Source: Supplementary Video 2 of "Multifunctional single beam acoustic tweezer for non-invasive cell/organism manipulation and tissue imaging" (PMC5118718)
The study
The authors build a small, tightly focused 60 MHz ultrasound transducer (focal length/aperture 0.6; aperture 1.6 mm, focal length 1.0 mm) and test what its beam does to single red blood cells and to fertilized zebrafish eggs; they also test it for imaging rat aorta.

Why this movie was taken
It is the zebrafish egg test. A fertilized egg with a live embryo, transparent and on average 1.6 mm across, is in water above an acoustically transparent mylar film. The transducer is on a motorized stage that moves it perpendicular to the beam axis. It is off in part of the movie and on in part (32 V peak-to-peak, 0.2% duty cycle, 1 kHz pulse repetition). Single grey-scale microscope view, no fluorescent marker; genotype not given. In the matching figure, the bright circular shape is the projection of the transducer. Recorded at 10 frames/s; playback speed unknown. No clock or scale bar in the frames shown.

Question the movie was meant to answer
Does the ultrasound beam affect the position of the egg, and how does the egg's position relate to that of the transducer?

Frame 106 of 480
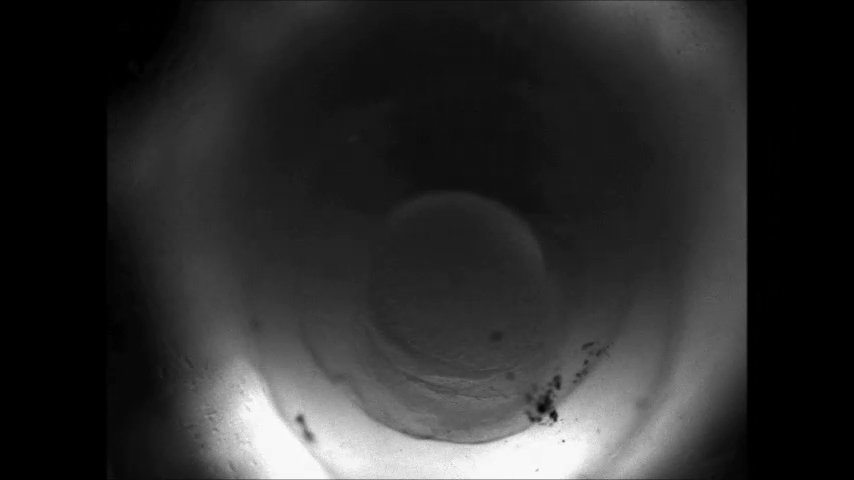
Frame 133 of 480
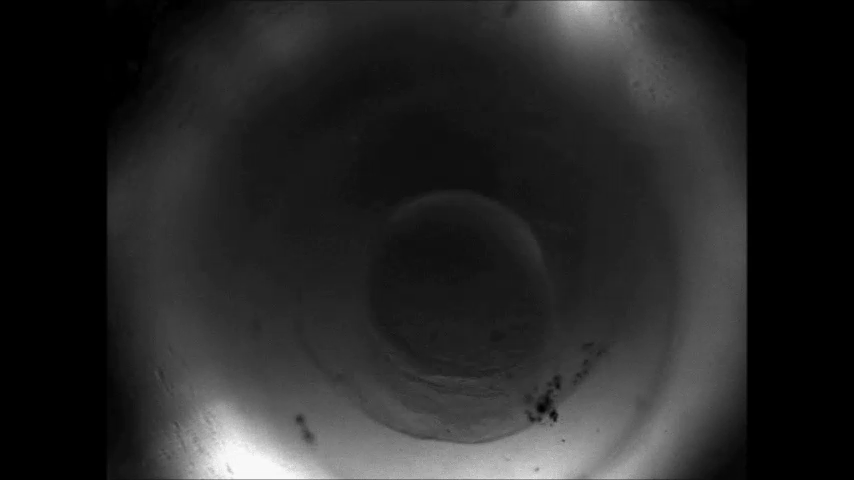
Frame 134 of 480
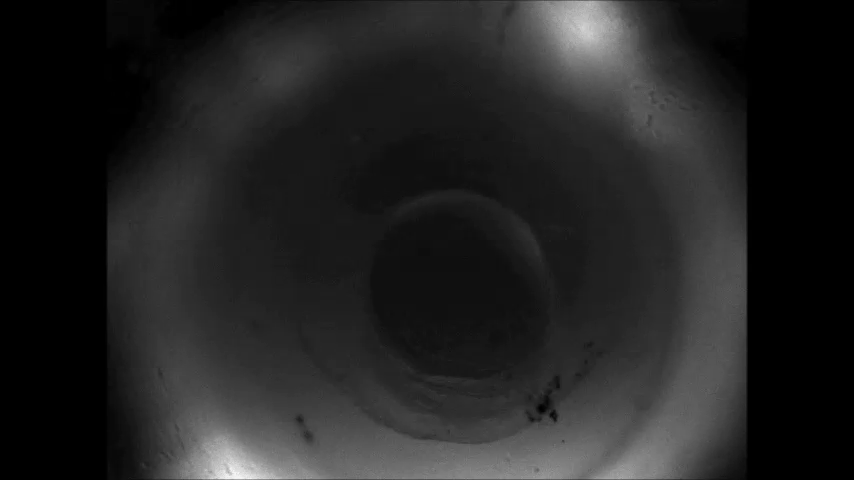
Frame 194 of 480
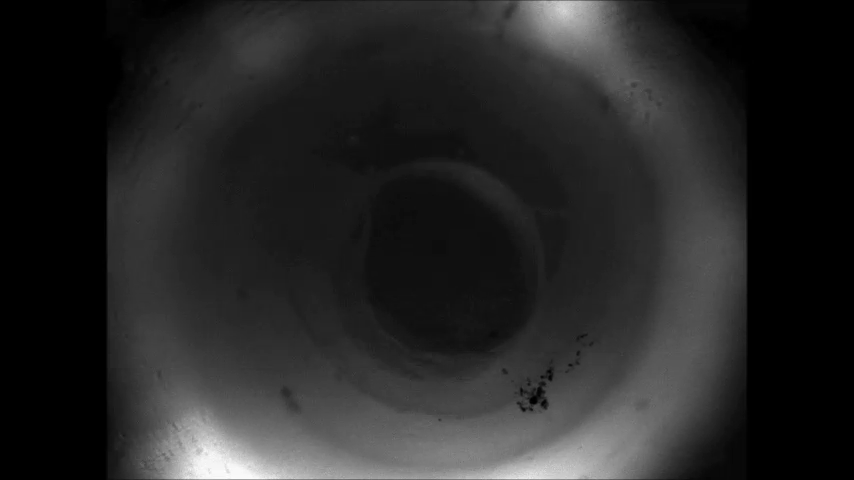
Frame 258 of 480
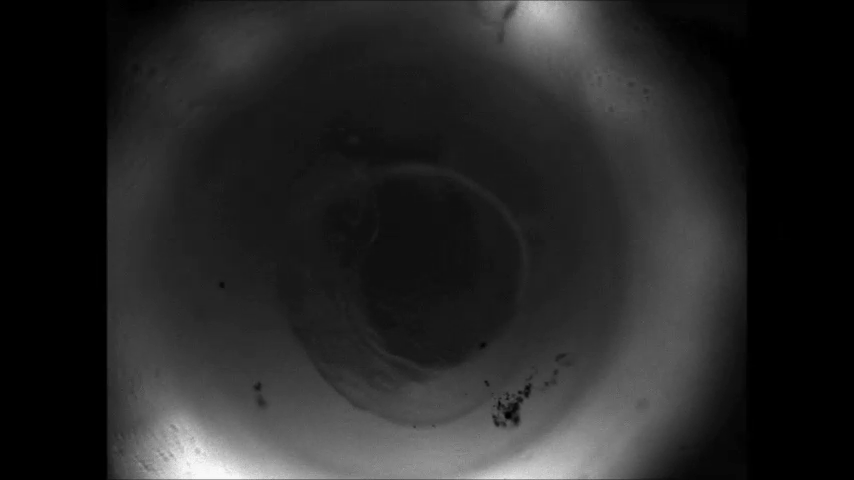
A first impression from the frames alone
The egg goes abruptly from ignoring the transducer to being drawn toward it, starting while the transducer is stationary. Seen: the chorion stays fixed through several sweeps of the ring up to about frame 176. It then shifts by about 6% of the egg's diameter within a few tenths of a second while the ring stands still, does not return, and follows the next ring step. Established: at 60 MHz the wavelength in water is about 25 µm, so an egg averaging 1.6 mm is roughly 60 wavelengths wide and about as wide as the transducer aperture. Inference: the beam came on here and pulled sideways on a body far larger than its focus, probably by refraction, scattering and absorption at internal or shell interfaces. The earlier sweeps act as a built-in control against stirred water. The beam's state is not shown, so cause is not proven.

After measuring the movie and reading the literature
Egg ignores, then follows, the moving ultrasound source
In one movie of one zebrafish egg, the egg stays put through 20 early steps of the ultrasound source, jumps slightly while the source is standing still, and then follows it, which fits the authors' own "beam off, then beam on" description.

First, what cannot be tested. The video carries no drive signal, and there is one egg, one onset, no sham and no visible switch-off. The other movie has no onset. Cause at frame 176 is therefore inferred.

What happens. A live zebrafish egg lies above a film while a small ultrasound transducer, seen as a light ring, is stepped about over it. In 20 of 20 steps up to frame 176 the egg does not respond (1 px or less), although the ring covers 192 px in x and 234 px in y. Water stirred by these moves is not enough to shift it.

Between frames 176 and 179 the egg jumps upward in the image: about 15 px for a particle pair, 6 px for a particle cluster, about 20 px for the top of the yolk. The ring does not step again until frame 189, and film marks hold to 0.2 px. The egg does not spring back. Afterwards it moves 2 px or more in 33 of 40 ring steps, in the ring's direction in x in 16 of 17 windows.

Corrections to the first reader. The shift is 3-6% of the diameter, depending on which outline is the chorion. It is not a simple slide. 'Toward the transducer' is weak for the first jump, because egg and ring were nearly concentric; it is well supported only for the later x steps.

Evidence against a clean switch. A yolk twitch of half a pixel precedes the jump. Ring-still shifts of 2-5 px recur at 222, 250 and 341. Seven of 33 steps in 177-400 give little response, and following is only about 0.24 px per ring px in x. These fit an egg that drags and slips, but also leave room for a knock.

Why. Beam switch-on with the transducer parked is the best explanation, about 90%, because the authors say that the device is off at first and on later and because responsiveness changes at the jump and stays changed. Refraction, scattering, absorption and streaming are untested; the authors draw a ray mechanism pulling the target to the focus.

Novelty. Figure 2 and both supplementary figures were viewed. The source states the off/on behaviour and the size relative to wavelength. The nearest other opened papers trap 6-12 um cells (PMC5658370) or reorient larvae in standing waves (PMC10944478). What is left is the onset's size and shape and the partial following, in one egg. Judgement: real, expected, already in the source paper.

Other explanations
1. A knock or stage jolt frees an egg stuck to the film, which is then carried by stirred water (about 5%). FOR: twitches at 35, 158 and 174 without ring motion; ring-still slips at 222, 250, 341. AGAINST: film pits do not shake; 20 earlier steps moved nothing.
2. Vertical move of the transducer at 176, pushing water or touching the egg (about 3%). FOR: three-axis stage; unequal movement of egg parts. AGAINST: the ring does not change at 176-180.
3. Acoustic streaming instead of radiation force after switch-on: still a beam effect, included in the 90%, cannot be separated (no tracers).
4. Embryo's own movement (under 1%). AGAINST: attached particles jump too, then the egg follows the ring.
5. Splice or camera shift (under 1%). AGAINST: pits and ring in register, with intermediate egg positions at 177 and 178.

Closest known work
Nearest opened: PMC5118718, the source itself: same movie, same off/on statement and pull-to-focus mechanism; only the measured onset and partial following are left.
PMC5658370 (opened, passages): single-beam tweezers at 153 MHz; says trapping with D<wavelength and D~wavelength has been shown and theory is unsettled; 6-12 um cells, not an egg.
PMC10944478 (opened, passages): levitates and reorients zebrafish larvae in standing waves at 0.6 MHz, 2.5 mm wavelength; same organism, different field.
PMC4559763 (not opened, abstract opening): acoustic levitation of zebrafish embryos, 2-14 hpf.
PMC4788601 (not opened, abstract opening): 50 MHz single-beam tweezer, 10 um particle.
PMC7447757 (not opened, abstract opening): selective single-beam cell manipulation.
No second single-beam whole-fish-egg experiment appeared in the searches, which cover only open papers' titles and abstracts.

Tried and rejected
Splice or camera jump: rejected. Ring motion at the jump: rejected. Whole-movie template tracking of the film pits failed because lighting changes (scores often under 0.5), so only short windows were used. Yolk template and phase-correlation values after 177 are unreliable because of shading; the kymograph was used. Post-jump yolk circle fits vary in radius (97 to 110-120 px), so the centre shift was not used. Ring shift is on a 6 px grid. Micrometre scale not adopted: chorion outline ambiguous, 1.6 mm is an average. Response of the egg to each ring step was counted on the cluster only.

